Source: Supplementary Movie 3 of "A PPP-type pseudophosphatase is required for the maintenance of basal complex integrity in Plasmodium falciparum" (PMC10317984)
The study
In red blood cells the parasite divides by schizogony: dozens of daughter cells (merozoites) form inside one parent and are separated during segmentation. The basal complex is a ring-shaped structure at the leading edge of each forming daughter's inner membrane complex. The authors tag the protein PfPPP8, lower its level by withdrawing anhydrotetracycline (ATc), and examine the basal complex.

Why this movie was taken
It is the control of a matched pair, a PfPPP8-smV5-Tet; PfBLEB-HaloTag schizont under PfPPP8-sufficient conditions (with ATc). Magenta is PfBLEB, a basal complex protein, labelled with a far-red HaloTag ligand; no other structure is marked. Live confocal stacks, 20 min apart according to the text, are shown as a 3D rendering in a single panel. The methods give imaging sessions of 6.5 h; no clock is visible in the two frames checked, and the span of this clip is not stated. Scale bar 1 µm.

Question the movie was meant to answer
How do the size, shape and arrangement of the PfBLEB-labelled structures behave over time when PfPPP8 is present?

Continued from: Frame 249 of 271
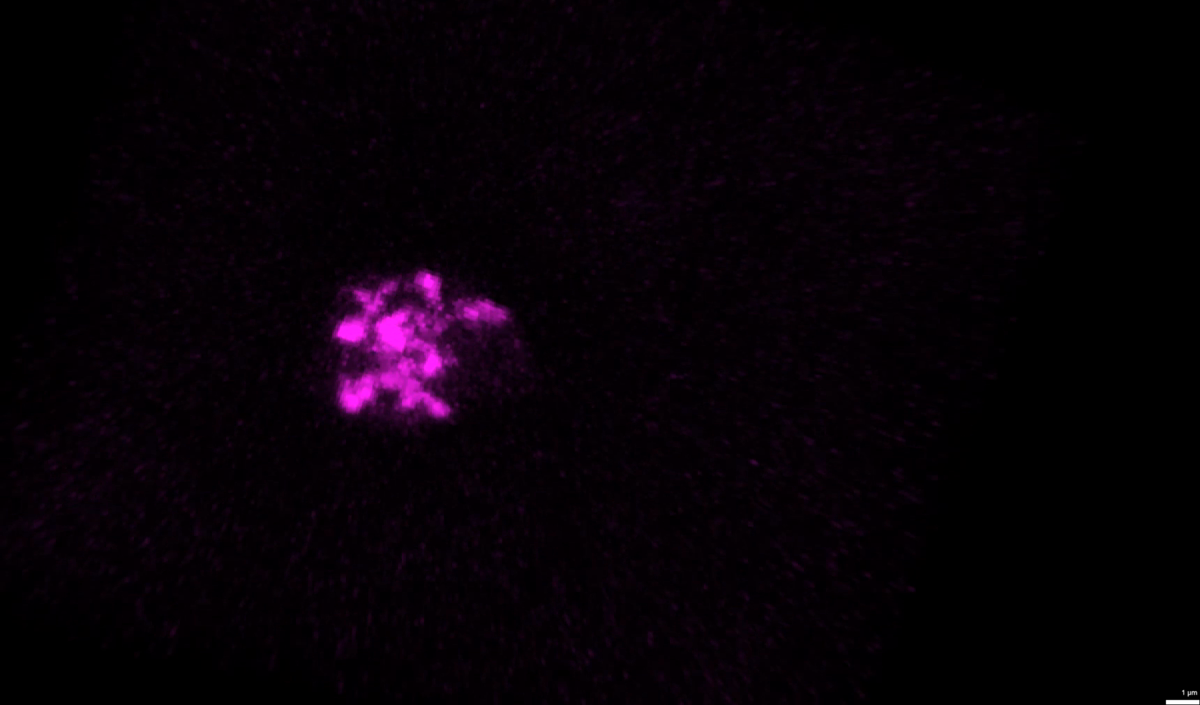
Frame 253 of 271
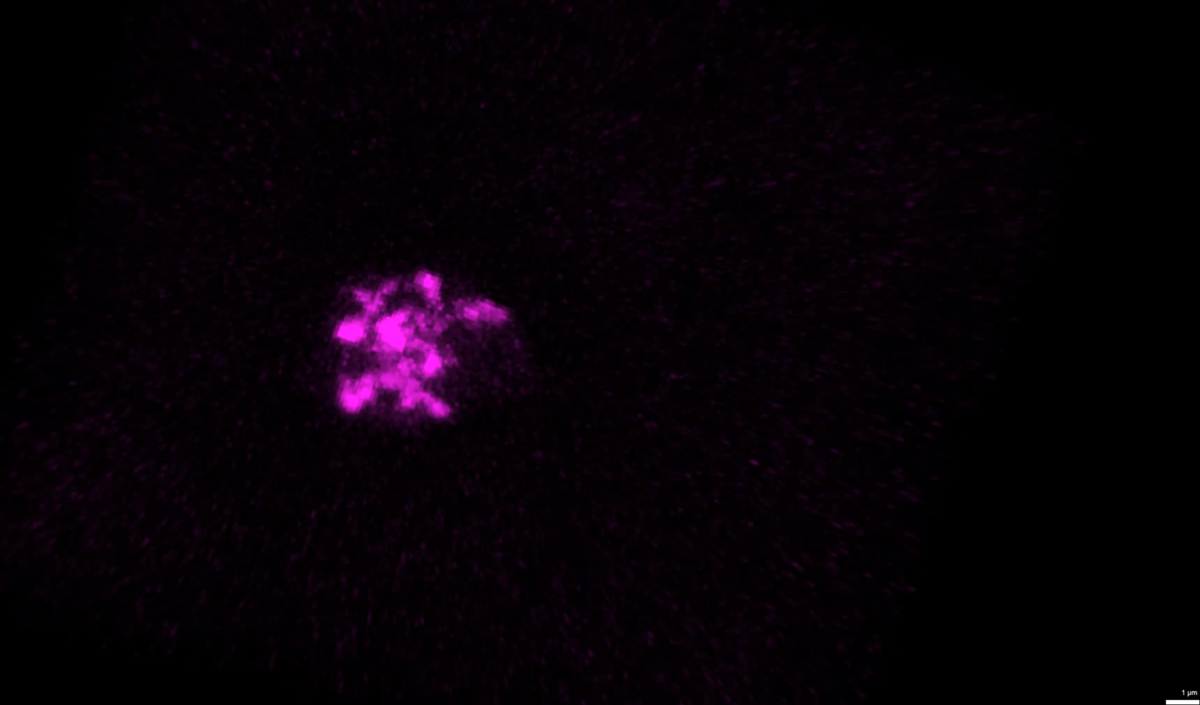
The schizont's basal complexes show no resolvable change: PfBLEB foci, the side arm and the background specks all hold their places, so this is almost certainly still the same stack. Whether contraction is continuing cannot be judged from it.

The held view qualifies the loss of openings described at frame 249. Beside the focus bordering the weakly labelled side, PfBLEB still surrounds a dark centre of roughly 0.3–0.4 µm, which may be a partly narrowed ring or just a gap between neighbouring foci. The larger foci, about 1 µm across, are probably several narrowed rings close together, since a single closing ring should be smaller.

The faint haze has a curved outer edge and, together with the cluster, spans about 6 µm, close to the earlier array. If it marks the parasite body, the rings have become compact within a parasite that has not shrunk or released its daughters, though out-of-focus light could also produce it.

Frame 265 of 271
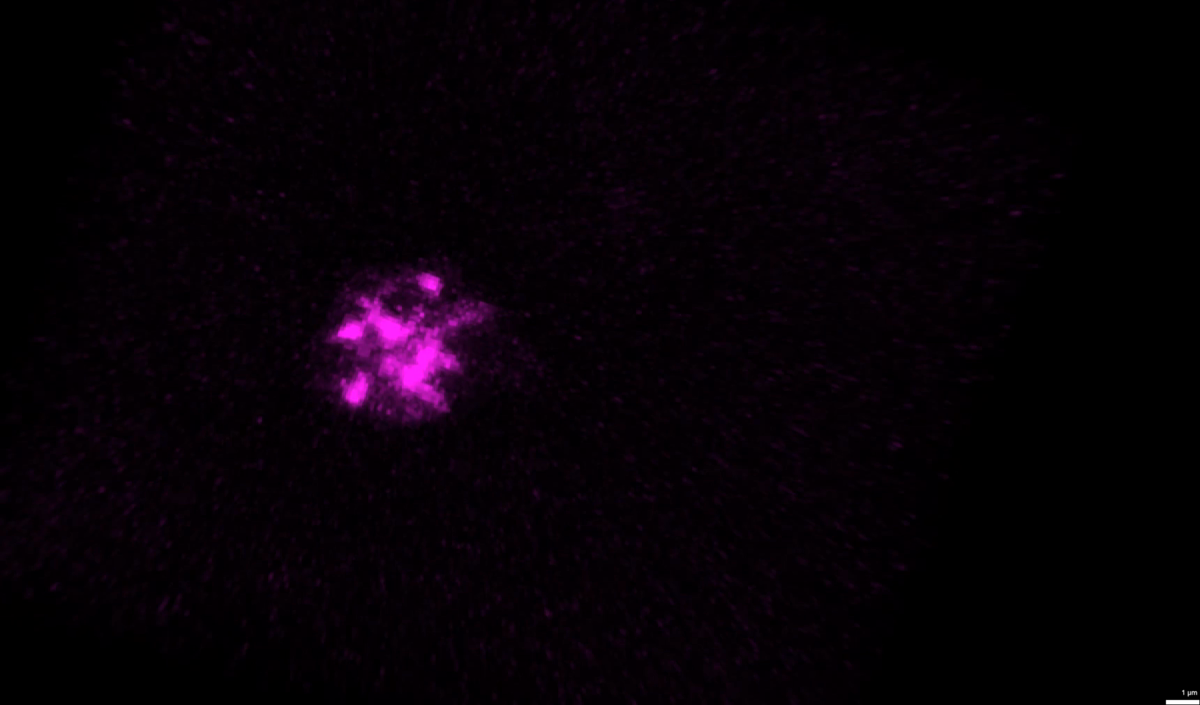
The schizont has probably advanced another 20 minutes, since the PfBLEB pattern and background specks are replaced together, and its basal complexes remain compact in a third consecutive stack. This strengthens the case for contraction. Several foci (upper, left and lower) nearly keep their positions across the step, as several also did between the two previous stacks, so whole-parasite rotation is a less likely explanation for what changed.

Elsewhere, separate foci beside the weakly labelled side have given way to one irregular mass about 2 µm long, and the small dark centre reported there is no longer evident. Narrowed rings may be converging on shared residual cytoplasm, although overlap in depth could also merge them. The former side arm has faded to a grainy streak, and haze close around the cluster is somewhat stronger, while the total PfBLEB signal falls by about 10%. Some PfBLEB may be leaving contracted rings as segmentation ends, but bleaching or poorer focus could contribute. The outlying foci show that convergence is incomplete, and no daughter release is visible.

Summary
A *P. falciparum* schizont divides by building an inner membrane complex around each daughter, with a basal complex ring riding the growing edge. In other work these rings widen, then contract in the last hours of segmentation (PMC11175456). Times here are inferred from twelve whole-pattern changes, two of them during the opening turn, each taken as the stated 20 min. The clock on the matched PfPPP8-deficient movie runs in 25-min steps, so true times may be a quarter longer.

At the start, PfBLEB formed a crowded peripheral shell about 7–8 by 6 µm, with small loops (frames 1–98, 0–60 min). From about 80 to 120 min, clearer open rings appeared, many 0.7–0.9 µm inside (frames 99–158). Possible narrowing at about 140 min (frame 159) was not sustained, as open loops returned at about 160 min (frames 174–196). The array became lobed and more compact at about 180 min (frame 197). Between about 200 and 240 min, most PfBLEB condensed into compact foci and irregular masses (frames 226–271), probably through ring contraction. No daughter release was seen.

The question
The movie answers partly. With PfPPP8 present, PfBLEB structures go from small, crowded loops in a shell (frames 34–98), to a mesh of larger open rings (99–158), to a lobed array still bearing open loops (197–225), then to compact foci in a smaller cluster about 4–5 µm across (226–271). The projected area of the array falls from about 27 to 15 µm², beginning before the foci appear. This fits expansion followed by contraction, with contraction better supported because compactness persists through three stacks. At the step to foci, the area falls by 18% while total signal hardly changes, so PfBLEB is concentrated rather than lost. Widening is modest and may partly reflect viewing angle. A second PfPPP8-sufficient schizont from the same study also goes from open rings to compact foci, whereas the deficient partner shows unequal, large loops that end as joined strands and patches. Individual rings could not be tracked or counted, so their uniformity, the fate of each ring and completion of segmentation remain unresolved. So few cells can suggest, but not establish, what depends on PfPPP8.

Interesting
First, most loops became foci within about one interval, after more than an hour of open rings, although the array as a whole had already been shrinking. Ring closure may be a rapid late step on top of a slower compaction. Confidence is moderate for the change and low for its true speed. Imaging every 1–2 min, with individual rings tracked in 3D, would test it.

Second, an open arch persisted at the upper rim after most loops had become compact, at frames 226–248. Daughters may contract slightly out of step. Confidence is low, since tilt and overlap could produce this. Adding IMC and nuclear markers would allow each ring to be assigned to its daughter and timed.

Third, haze close around the foci strengthened while the side arm faded to a grainy streak and total signal fell by about 10% in the last step (frames 249–265). Faint signal on the weakly labelled side was already present much earlier, so only the later rise is new. Some PfBLEB may leave contracted rings, as other basal complex proteins, PfMyoJ and PfSLACR, do late in segmentation, probably into the residual body (PMC11175456). Confidence is low, because bleaching and out-of-focus light are alternatives. Membrane and cytoplasmic markers, total-intensity measurements with bleaching controls, and super-resolution imaging of fixed late schizonts would distinguish these.

